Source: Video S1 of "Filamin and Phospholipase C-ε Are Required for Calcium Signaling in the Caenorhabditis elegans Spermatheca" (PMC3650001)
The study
The authors film the spermatheca of living, anaesthetised C. elegans hermaphrodites. This contractile myoepithelial tube stores sperm; oocytes enter it from the ovary, are fertilized there and pass on towards the uterus. They test what filamin (FLN-1) and IP3 signalling genes do in it.

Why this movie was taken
It is the wild-type reference recording. Spermathecal cells express the calcium sensor GCaMP3 from the fln-1 promoter (xbIs1101; brighter when calcium rises). It is a single wide-field fluorescence view with one focal plane through the middle of the spermatheca. Colours are a lookup table for intensity: cool colours low, warm colours high. Distal (ovary side) is right; proximal, with the spermatheca-uterine (sp-ut) valve, is towards the left. The caption says the sujc core cell is also visible, below the embryo. Recording starts shortly before an oocyte enters. Images were acquired at 1 per second; the clock shows minutes:seconds, 00:00 to 16:38; playback is 20 times real time. Field 100 x 50 µm.

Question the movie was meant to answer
Does the calcium signal in the spermatheca change during passage of an oocyte, and if so when and where?

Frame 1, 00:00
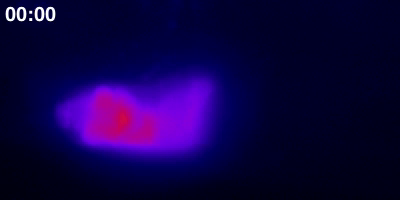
The spermatheca is a flexible tube of 24 contractile myoepithelial cells: a distal neck facing the ovary and a central bag that stores sperm. The sp-ut valve, with its sujc core cell, closes the uterine end. From other work, sheath contractions normally pull the dilating neck over the oocyte, which is fertilized as it stretches the bag. After a delay, the neck and bag constrict, the valve opens and the embryo is expelled. IP3 can release calcium from the endoplasmic reticulum, and calcium promotes actomyosin contraction, while filamin crosslinks actin and may help cells sense stretch. GCaMP3 therefore tests whether calcium rises on entry, during holding or at exit, and in which region.

At present the spermatheca is at rest before entry: it is compact, about 40 µm long, and no embryo-sized cavity distends it. GCaMP3 is low to moderate and strongest in the proximal half. That could be higher calcium, but the folded, overlapping walls of an empty bag also add signal in wide-field, so one frame cannot decide. The dark region beyond the distal end lacks appreciable reporter signal; an oocyte is probably waiting there, unlabelled and so invisible. This is the baseline for later changes.

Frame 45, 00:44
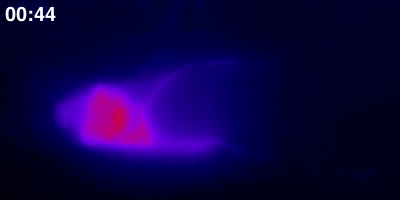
The oocyte is now entering the spermatheca. The distal tissue holds its resting shape until about 00:28. By 00:36 its edge is being indented and drawn out, and by 00:44 the neck is open around a rounded, unlabelled oocyte front that reaches about 15 µm inside the former distal end. The neck walls also extend roughly as far beyond that end, so the spermatheca is being pulled over the oocyte as well as being filled by it. The unlabelled sheath probably supplies that pull, while the neck cells yield.

GCaMP3 shows no clear calcium rise with this first stretch. The proximal bag, not yet distended, keeps its baseline brightness, and the distal signal falls. That fall is probably mostly geometric, because folded, overlapping cells are spread into a thin wall around a dark oocyte, though a small calcium change could be hidden by it. Dilation therefore begins without a detectable calcium surge; any response to stretch must come later.

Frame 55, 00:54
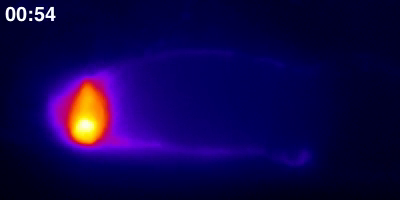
The proximal end of the spermatheca, beside the sp-ut valve, fires a fast calcium transient just as the oocyte becomes almost fully enclosed. Through 00:52, GCaMP3 summed over the tissue stays within about 3% of rest while the bag is unfolded and pushed into a narrower proximal cap; by 00:54 the sum jumps by about a third, nearly all of it in that cap, brightest on one side. The tissue barely changes shape in those two seconds, so folding cannot explain the jump. The cap is probably folded proximal bag cells abutting the valve. The narrower tip on its uterine side, where the sujc core cell should lie, stays much dimmer, so that cell is an unlikely source. Other GCaMP3 recordings also place an immediate rise at the sp-ut valve on oocyte entry (PMC7340503).

The walls around the oocyte stay thin and dim, so the response is local, not a wave through the bag. It comes about 18 s after the neck is first indented, suggesting a threshold or a late trigger. PLC-1, which makes IP3, may not be essential for it: in the same study's plc-1 mutant recording the proximal cap still brightens on entry. The transient may tighten the valve against the incoming oocyte, though no constriction is resolved here.

Meanwhile the neck advances to enclose a roughly 50 µm cavity. One distal lip curls, perhaps beginning closure, but the walls have not visibly met.

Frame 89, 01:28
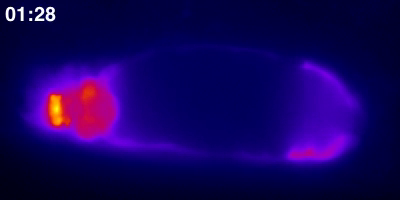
The spermatheca is closing its neck behind the oocyte while the proximal calcium transient peaks and decays. The neck first advances about 12 µm further; then its lips bend inward, narrowing the opening from roughly 20 to 8 µm, so the oocyte is now almost wholly enclosed. GCaMP3 rises in the neck from about 01:00 and keeps rising as it curves. Calcium-driven actomyosin contraction probably helps closure, although constriction also thickens and overlaps the cells, adding signal. The stretched middle of the bag stays dim, so calcium is active at both ends but not between them.

The proximal transient is strongest around 01:00–01:06 and fades by 01:28, consistent with release followed by calcium reuptake. As it fades, a narrow bar about 8 µm to its uterine side lights up between 01:16 and 01:22 and stays bright. Its place in the core of the valve makes it probably the sujc core cell, switching on about 25 s after the bag cells next to it. The plc-1 mutant recording shows the same order, cap first and bar second, so neither needs the full bag response. No valve opening is visible.

Tissue beside the valve on its uterine side also glows faintly for about six seconds at 01:04 and again at 01:28. It could be out-of-focus valve or uterine cells with brief calcium rises, or tissue moving through the focal plane.

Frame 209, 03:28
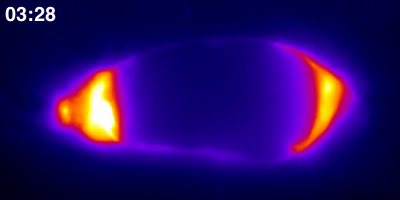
The spermatheca has sealed its neck behind the oocyte and now holds it with calcium high at both ends. The neck walls meet by 01:48, and GCaMP3 keeps rising until about 02:30 as the closed neck compacts into a dense cap. Peak brightness there about doubles after 01:30, whereas in the study's calcium-insensitive GFP recording a closing neck gains only about 40%. Thickening therefore explains part of the rise, and calcium probably the rest. The neck then plateaus.

The proximal bag fires again, climbing from 02:50 to saturate the display by 03:12 with little change in outline, so this is mostly a real calcium rise. As it peaks, the neck dips: its signal falls by about a quarter between 03:04 and 03:12 before climbing again. By 03:28 the neck is at its brightest so far and its signal extends along the adjoining walls, so activity spreads locally at this end. The two ends do not simply rise together; whether one influences the other is unknown, and the dim middle shows no resolved wave.

The cavity shortens to about 50 µm and widens slightly, as if squeezed from its ends. The probable sujc core cell shrinks and no exit opens, so these contractions probably hold the egg, presumably now fertilized, rather than expel it.

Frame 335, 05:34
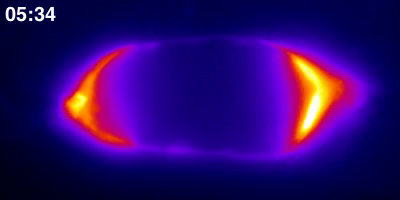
The closed distal end of the spermatheca now fires a train of calcium pulses while the egg settles deeper into the proximal bag. After 03:28, distal GCaMP3 peaks at 03:30, 03:44, 04:14, 04:36, 04:56 and 05:14 and is climbing steeply again by 05:34, so most pulses come about 20 s apart. Between them it falls far: near 04:02 to less than half of the 03:44 peak. The cap shifts and thickens only slightly within a pulse, so these reversals are mostly calcium release and reuptake. The GFP control shows no such oscillation, and the plc-1 mutant recording lacks the pulse train, which favours IP3-driven release. Later peaks are generally stronger as the cap thickens into a wedge, so compaction probably adds to that trend.

The proximal transient decays by 04:12. That end then varies much less, but it brightens slightly about 6–10 s after most distal peaks, while the walls between brighten after about 2 s. This favours distal-first activity, perhaps passed through the gap junctions known to join these cells (PMC6473838), although scattered light from the cap inflates the middle.

The proximal wall yields meanwhile: its blunt plug becomes a thin cup, and the cavity advances roughly 7 µm toward the valve. Repeated distal squeezing against a more relaxed proximal bag could drive this. The valve remains shut, with the probable core cell at its tip.

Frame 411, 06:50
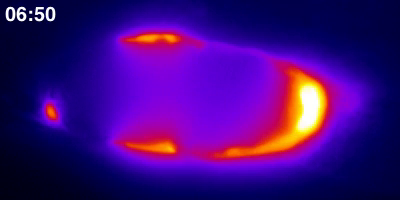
The spermatheca has opened its valve and begun expelling the embryo into the uterus, driven mainly from the distal end. Distal pulses peak at 05:36 and 05:52, but after the dip at 05:44 the signal stops returning to low levels and stays high. The apex beside the valve flashes at about 05:42–05:54. During this sustained distal activity the proximal wall parts, between 06:04 and 06:08, on one side of the bright body at the apex. The largest distal surge so far starts only after 06:24, peaks at 06:46 and is already falling by 06:50; it therefore follows opening and probably helps power expulsion.

The proximal lips spread about 25 µm apart and slide back over the unlabelled embryo, while the distal cap moves little: the bag shortens around its contents. The apical body, continuous with the bar lit in the valve since 01:20, detaches from the lower lip by about 06:24 and is displaced toward the uterus, below the embryo's path. That fits the sujc core cell.

Calcium now probably reaches the bag's middle too: signal extends from the distal cap along one wall and the previously dark centre brightens. Shortening also concentrates reporter, especially in the bunching lips, so not all the increase is calcium. The distal half narrows and its cap rounds, consistent with coordinated actomyosin contraction pushing the embryo out.

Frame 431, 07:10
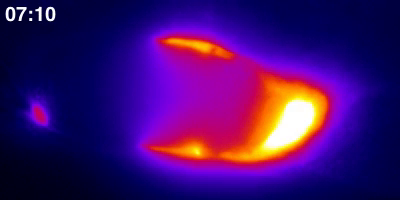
The spermatheca now fires a stronger calcium pulse through the bag as it keeps expelling the embryo. Distal GCaMP3 keeps dropping to a trough at 06:54–06:56, rebounds at 07:00 and saturates a large area of the display by 07:04. Summed over the tissue, this pulse peaks at 07:06, about a fifth above the one at 06:46 even though the display clips it. The cap lights first while the middle walls are still dim; within about four seconds those walls and the proximal lips brighten too. This suggests distal-to-proximal spread, perhaps through gap junctions, although glare from the cap adds to the central haze. The rise is too fast for thickening alone, and by 07:10 the signal falls without the bag lengthening, consistent with calcium release and reuptake.

The lips slide back another 7–9 µm toward a nearly stationary cap, even during the dip. Actomyosin tension therefore probably outlasts each pulse. The lips remain about 26 µm apart, so the embryo probably still occupies the exit. The sujc core cell dims and shifts about 3 µm farther toward the uterus; falling calcium or defocus could explain its dimming.

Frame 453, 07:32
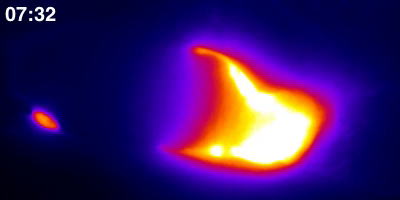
The spermatheca now drives expulsion with repeated calcium pulses that involve nearly the whole bag. GCaMP3 reaches a trough at 07:14, rises first mainly in the distal cap, then surges through the cap and both walls by 07:20. It holds until 07:24, dips at 07:28–07:30 and is climbing again by 07:32, so pulses now recur about every 16 s. Such fast reversals in a steadily shrinking tissue indicate repeated calcium release and reuptake, probably IP3-driven. The second trough stays well above the first, so calcium may not fully clear between pulses, although compaction and glare also raise the signal.

One lip retracts another 8–9 µm and the other about 3 µm, through rises and dips alike, so actomyosin probably integrates the pulses into sustained tension. One wall bends inward and the cavity becomes a shallow cup, as expected if the bag closes behind the embryo's departing rear. The lips remain about 26 µm apart, so exit is incomplete.

The sujc core cell brightens gradually, even during the bag's dip; this suggests separate calcium control, though refocusing could contribute.

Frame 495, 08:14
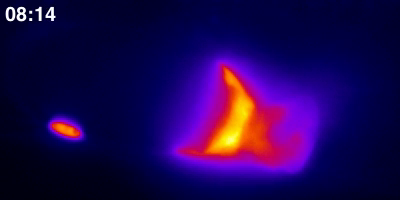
The spermatheca ends its strongest run of calcium activity, and the decay starts at the distal end. GCaMP3 rises to a peak around 07:40, when the middle of the bag joins the distal cap and walls in saturating the display. This high phase lasts longer than the earlier pulses. One side of the distal end dims by 07:46, most of the cap follows by 08:00, and signal falls steeply through the whole bag by 08:08. The distal outline hardly expands, so this is mainly calcium clearance, probably by reuptake into stores, rather than thinning. It leaves the proximal wall brightest; later calcium decay or denser folding there could explain that.

The lips retract another 3–7 µm, even as calcium falls, consistent with tension outlasting the signal. They remain about 25 µm apart, so the exit has not closed.

The sujc core cell reverses course, moving about 5 µm back toward the bag, probably by recoil as the embryo clears the valve. It stays bright while the bag dims, strengthening the case for separate calcium control.

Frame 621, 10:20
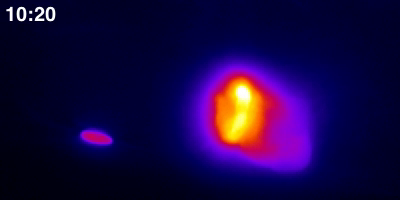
The spermatheca finishes releasing the embryo and recoils into a compact, closed sac. Its proximal lips, still about 22 µm apart at 08:36, draw together steadily. The cup that held the embryo's rear fills in between 09:16 and 10:00, leaving a rounded proximal end, so the unlabelled embryo has presumably cleared the exit by then.

GCaMP3 keeps falling through the bag until 08:36, then climbs in the lips and proximal wall to a maximum around 09:16–09:38, while the distal end stays dim. This slow rise follows the lips as they shorten, thicken and fold, so much of it is probably concentrated reporter rather than a new calcium surge; residual calcium could contribute. The shape then barely changes and the signal eases slightly.

The sujc core cell moves about 8 µm back toward the bag, extending the earlier recoil as the valve tissue is released from stretch. It dims as the proximal bag brightens, so falling calcium is likely, again apparently controlled separately.

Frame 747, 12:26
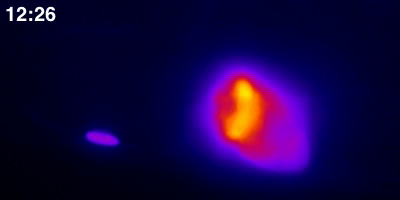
The spermatheca is settling after expulsion: it stays closed and compact while its proximal signal slowly fades, with no new calcium pulse. GCaMP3 summed over the tissue falls by about a tenth over two minutes with only minor flicker, most clearly in the proximal margin, leaving a curved band as the brightest tissue. The outline hardly changes, so gradual calcium clearance probably contributes. Photobleaching explains the decline poorly: the dim distal end holds nearly steady, and the study's GFP control loses only a few per cent in twelve minutes. The band is probably where the emptied walls are folded most thickly, which would keep it bright even at low calcium.

The bag is about 31 µm along its longest axis, against roughly 37–40 µm before entry, and it is also broader and lies tilted. It has not returned to its slender resting shape. Residual actomyosin tension, slow unfolding or pressure from the embryo beside it could hold it so.

The sujc core cell keeps dimming and creeps another 1–2 µm toward the bag, so its recoil is nearly finished. Its calcium is probably falling too, though defocus could add to the loss.

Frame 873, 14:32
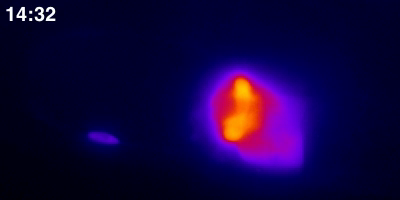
The spermatheca remains closed and quiescent: no calcium pulse appears, and its walls do not demonstrably rearrange. GCaMP3 in the proximal band holds nearly steady until 13:44. At 13:46 the bag blurs and at 13:48 it returns sharper, and in that step the single band becomes two bright lobes. This is a change of focal plane, so the lobes are probably existing folds seen at another depth, not a fold slipping or local calcium clearance. In the new plane the bag's signal eases by about a tenth until 14:12 and then holds. Slow calcium clearance could cause this, but further focal drift could too. The change has neither the speed nor the reversals of the expulsion pulses.

The bag shows no general relengthening. Its distal face moves in by 1–2 µm, perhaps pressed by the next, unlabelled oocyte or held by residual actomyosin tension.

The sujc core cell stays almost in place, so its recoil is essentially over. It fades slowly before 13:44, then loses brightness at the refocusing and changes little more by 14:32. Only the gradual part is evidence for falling calcium.

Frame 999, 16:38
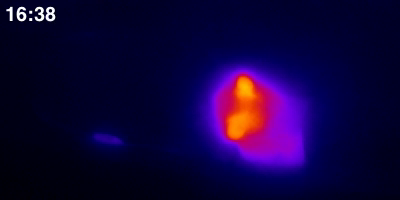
The spermatheca ends the recording closed, compact and nearly quiet. GCaMP3 in both proximal lobes rises modestly near 15:00 and again to about 15:40–15:56, then falls slightly below its starting level by 16:38. The outline and fold pattern barely change, so a weak, slow calcium fluctuation is possible, but a small focus shift could also explain it. It has neither the speed nor the spread of the expulsion pulses. The distal face is not indented or opened, so no second oocyte has begun to enter.

The sujc core cell dims further without following the lobes' rise, almost to the level its site had before it first lit up. It moves about 1 µm, probably residual recoil or small tissue movement.

Across the passage, calcium thus stays low at first stretch, pulses at the ends while the egg is held, surges through the bag during expulsion, then subsides. GCaMP3 summed over the tissue rises to more than four times rest and ends only about 10% above it, so calcium is nearly back to baseline. The bag, about 29 µm along its longest axis, is still shorter and broader than before entry, so mechanical recovery lags behind calcium, probably through residual tension or folding.

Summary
The spermatheca is a contractile tube that takes in an oocyte, holds it and expels it as an embryo; GCaMP3 reports calcium, which is known to promote actomyosin contraction. At rest (00:00) the bag is compact and fairly dim. The neck opens around an unlabelled oocyte by 00:44 without a detectable calcium rise. A proximal transient begins at 00:54; the probable sujc core cell lights up separately at 01:16–01:22; the neck brightens from 01:00, closing by 01:48. The proximal bag fires again from 02:50. From 03:30 the distal end pulses about every 20 s while the stretched middle stays dim, and after 05:44 its signal stays high. The proximal wall parts between 06:04 and 06:08, then strong pulses at about 06:46, 07:06, 07:22 and 07:38 spread through the bag as it shortens behind the embryo. Signal falls steeply by 08:08, distal end first. The lips close by about 10:00, when the embryo has presumably left. The bag then stays short, folded and without clear pulses until 16:38; the band's apparent split at 13:48 is a change of focus. Actomyosin tension probably drives expulsion, but force and myosin were not recorded.

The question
Yes: calcium almost certainly changes during passage, and the movie answers when and where clearly at the level of regions. It stays low during first stretch (00:44), jumps at the proximal end (00:52–00:54), rises again there during holding (02:50–03:12) while the closed distal end soon oscillates (03:30–05:52), and is strongest through the bag during expulsion (06:40–07:46), before falling by 08:08. GCaMP3 summed over the tissue stays within 3% of rest until 00:52, exceeds four times rest at 07:06–07:22 and ends about 10% above it. In the study's calcium-insensitive GFP recording the sum varies by only about 10% and does not pulse, so shape change cannot account for this. Amplitude is answered only partly: display saturation, folding, glare, focus shifts and the lack of a reference fluorophore in the same animal limit local readings, especially at 09:16–10:20. One recording cannot establish variability; the plc-1 mutant recording, which lacks the bag pulses, supports a role for IP3, but this movie alone tests neither IP3 nor filamin.

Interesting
1. The bag keeps shortening while GCaMP3 dips (06:46–06:56, 07:06–07:14, 07:24–07:30) and falls (by 08:08). Actomyosin may integrate pulses into lasting tension, though elastic recoil could contribute. The observation is fairly sure, the mechanism less so. Image calcium with labelled myosin, then inhibit Rho kinase or cut walls by laser during a dip.

2. The proximal wall parts at 06:04–06:08, after a train of distal pulses has merged into sustained distal signal but before the strongest surges. Valve opening may therefore need accumulated or sustained distal pressure, relaxation of the valve, or both, and release of resistance might even promote the surges. The order is clear in this recording, causality uncertain. Film many passages with a valve marker, and ablate or optogenetically activate valve cells.

3. The sujc core cell, followed from 01:20 as a bar in the valve, lights after the first proximal transient, brightens during the bag's dip at 07:28, stays bright as the bag dims by 08:08, and dims later as the proximal bag brightens. In the plc-1 mutant recording a bar in the same place still lights while the bag stays quiet. Separate calcium control is therefore likely, but focus could explain some changes. Test with a cell-specific ratiometric sensor, z-stacks and cell-specific perturbation of IP3 signalling.

